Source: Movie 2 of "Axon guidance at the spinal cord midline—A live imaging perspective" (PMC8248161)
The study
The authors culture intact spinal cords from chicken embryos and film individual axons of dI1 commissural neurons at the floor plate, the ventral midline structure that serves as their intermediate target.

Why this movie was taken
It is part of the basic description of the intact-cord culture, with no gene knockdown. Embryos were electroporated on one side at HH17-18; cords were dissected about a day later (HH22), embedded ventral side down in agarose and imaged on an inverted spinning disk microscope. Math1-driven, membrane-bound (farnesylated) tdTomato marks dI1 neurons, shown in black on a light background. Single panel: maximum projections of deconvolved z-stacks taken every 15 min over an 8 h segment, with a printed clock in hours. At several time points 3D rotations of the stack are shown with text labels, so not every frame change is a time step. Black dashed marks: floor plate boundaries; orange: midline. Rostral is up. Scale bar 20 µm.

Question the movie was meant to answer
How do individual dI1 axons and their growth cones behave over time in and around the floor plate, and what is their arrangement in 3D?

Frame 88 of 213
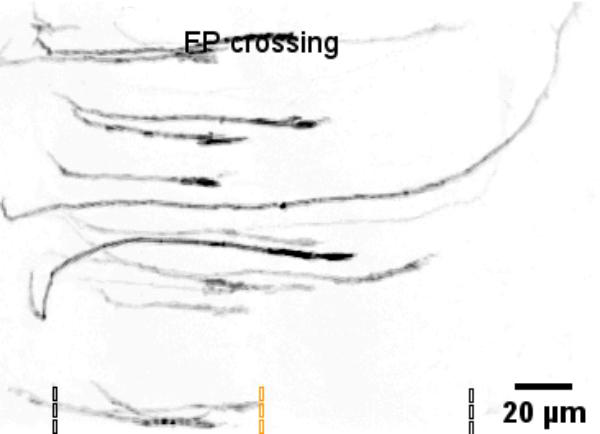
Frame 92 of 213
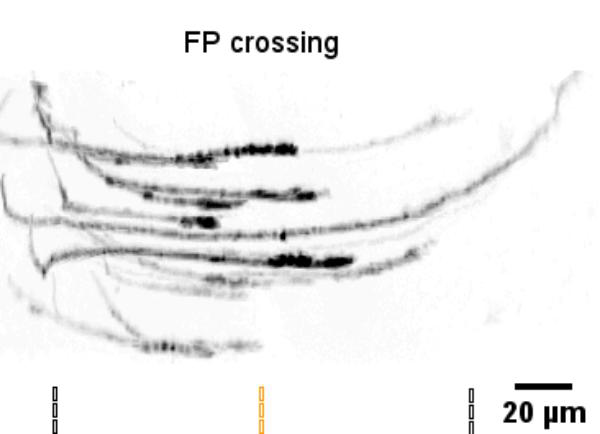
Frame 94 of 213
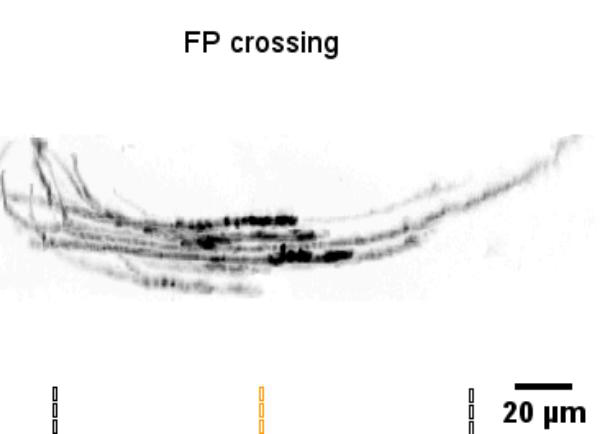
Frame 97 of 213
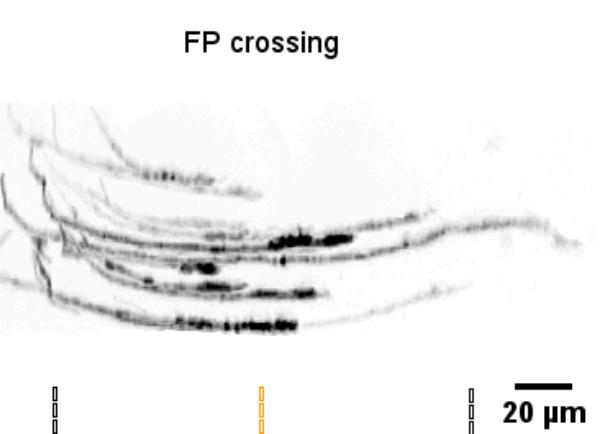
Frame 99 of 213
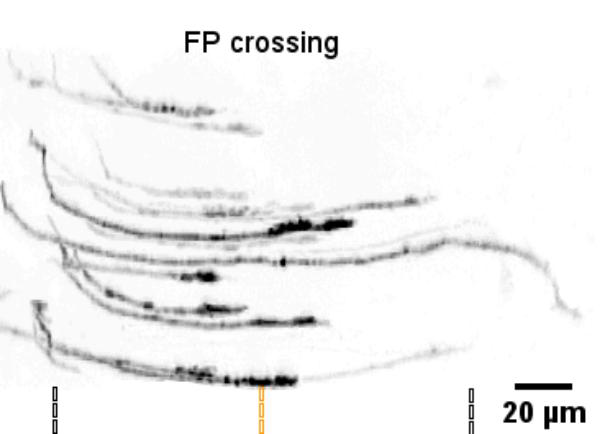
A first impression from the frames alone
A growth cone changes its plane of spread: deep and narrow while crossing, flattened along the cord at exit. In the 3.5 h rotation the strongest cone is only about 2 µm wide along the cord but about 4-5 µm deep, with a dorsal spike visible from both viewing directions. My earlier notes on the 5.5 h rotation put the same cone at about 18 µm along the cord and 7-9 µm in depth. The flat projection hides this reorientation. It may reflect release from between floor plate cell feet, or a switch from sampling cell bodies dorsally to comparing rostral and caudal cues. Axial blur inflates depth, so the rostrocaudal broadening is the secure part.

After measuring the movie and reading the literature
Growth cones spread along the cord at exit
Nerve fibre tips crossing the midline of the chick spinal cord stay narrow along the cord and then suddenly spread along it as they leave; the paper itself reports this as a 90-degree switch of shape, though thinning in depth could not be confirmed in this movie.

A dI1 axon crosses the floor plate through a layer of thin, tall basal feet of floor plate cells, then leaves and turns rostrally. The first reader thought the brightest growth cone in Movie 2 was narrow and deep while crossing and flattened along the cord at exit.

First, what did not hold: the flattening in depth. Near edge-on, the cone is about 4.2 µm deep at 3.5 h and 3.7-4.3 µm at 5.5 h. Thin shafts also look 2.6-3.2 µm deep, although only about 1 µm wide, and the crossing cone is saturated. The stack has 1.5 µm steps, an air objective and 2D deconvolution. A blur-corrected depth cannot be obtained from these frames.

The broadening along the cord did hold. The front of the strong cone spans 1.8-3.9 µm at all eight time points from 3.0 to 4.75 h and 15.8 µm one frame later. In 4 of 5 exiting cones the width at least doubles within one 15-min step; the fifth broadens more gradually by eye and was not tracked reliably. One cone still inside the floor plate stays narrow. Bending of the axon inflates the largest values.

Elsewhere the picture agrees by eye. Cones inside the floor plate are deep and narrow in Movies 10, 11, 13 and 14, and spread along the cord at exit in Movies 14 and 15. I measured one cone through exit in Movie 14: maximum width rose from 3.7 to 12.9 µm and median depth fell from 5.1-5.7 to 4.1 µm, but the shaft's apparent depth fell too. The ratio of depth to width reverses; loss of depth beyond blur remains unproven in my measurements. Fixed cones make blur alone unlikely.

The source paper reports the whole finding. Its text states a switch of about 90° after exit, with dorsoventral flattening and longitudinal enlargement. Figure 10 shows it, Figure 9 plots the larger area at exit, Figure 11 shows the feet and Figure 13 draws the change. Figures 7 and 8 cover timing and speed only. Ducuing et al. 2020 (PMC7775108) had already described the thin, dorsoventrally elongated shape of crossing cones among glial corridors.

The cause is untested. Confinement between feet and release at exit fits the anatomy; a change in signalling fits as well. Neither the reader's sampling idea nor release was perturbed here. What is left as new is small: the broadening is abrupt, and in two measured cones was not clearly matched by loss of depth.

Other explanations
1. Axial blur makes every cone look deep. Partly true: shafts 0.8-1.1 µm wide look 2.6-3.2 µm deep; 20x air objective, 1.5 µm steps, 2D nearest-neighbour deconvolution. It can explain much of the depth in Movie 2, but not the broadening along the cord, nor easily the fixed cone standing tall and narrow in Movie 11. As the whole explanation: 0.05.
2. Turning: a long cone already pointing rostrally counts as broad. The strong axon and cone A bend at exit, so it inflates 16-21 µm. Cones B and E spread both ways before clear bending, as do cones in Movies 14 and 15. Contributes in Movie 2: 0.6; whole explanation: 0.1.
3. Signalling rather than space: SlitC-PlexinA1 keeps crossing cones compact, or Wnt/Shh cues evoke filopodia at exit. PMC7775108: PlexinA1 Y1815F gave 17% complex cones against 5% in wild type. Main cause: 0.35; untested and not separable here.
4. Sampling cell bodies dorsally, then comparing rostral and caudal cues (reader's idea): untested. The paper does see dorsal protrusions before exit in 63% of 32 cones, which fits but does not show sampling.

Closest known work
PMC8248161 (source, opened): same finding, same claim of alignment to basal feet, shown in 40x movies and fixed tissue rather than from Movie 2. Nearest result; nothing of substance is left as new.
PMC7775108 (Ducuing et al. 2020, opened): wild-type crossing cones rostrocaudally thin and dorsoventrally elongated, between glial pillars forming narrow corridors; links SlitC-PlexinA1 to compact shape. Same crossing shape; the passages I read do not describe a plane switch at exit.
PMC5779225 and PMC10617602 (not opened; openings seen): signalling at exit and turning, no cone plane in those openings.
Bovolenta & Dodd 1990 and Yaginuma et al. 1991: cited by the source for shape change, not read.
Left as new: only the one-frame timing of the broadening in Movie 2, a small detail.

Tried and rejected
Fully edge-on frames (95, 113, 140, 158): axons overlap, so frames about one rotation step away were used. Strong-axon shaft depth in frames 94 and 96 and lead-shaft depth in frames 93, 94 and 96: contaminated. First Movie 14 column counts: neighbours and arrows in the window; replaced by a check, where frame 46-47 shafts may still be thickened by neighbouring axons. Automatic tracking of cones A, B, D, E and F hops to neighbours in later frames; at threshold 40 B rises less cleanly (tracker 3.2, 1.4, 7.0, 8.8 µm over frames 22-25) and D is lost. The band extent of 21-24 µm at 5.5 h includes bent axon and is not used. My earlier statement that Movie 14 settles the thinning in depth was withdrawn after a check.

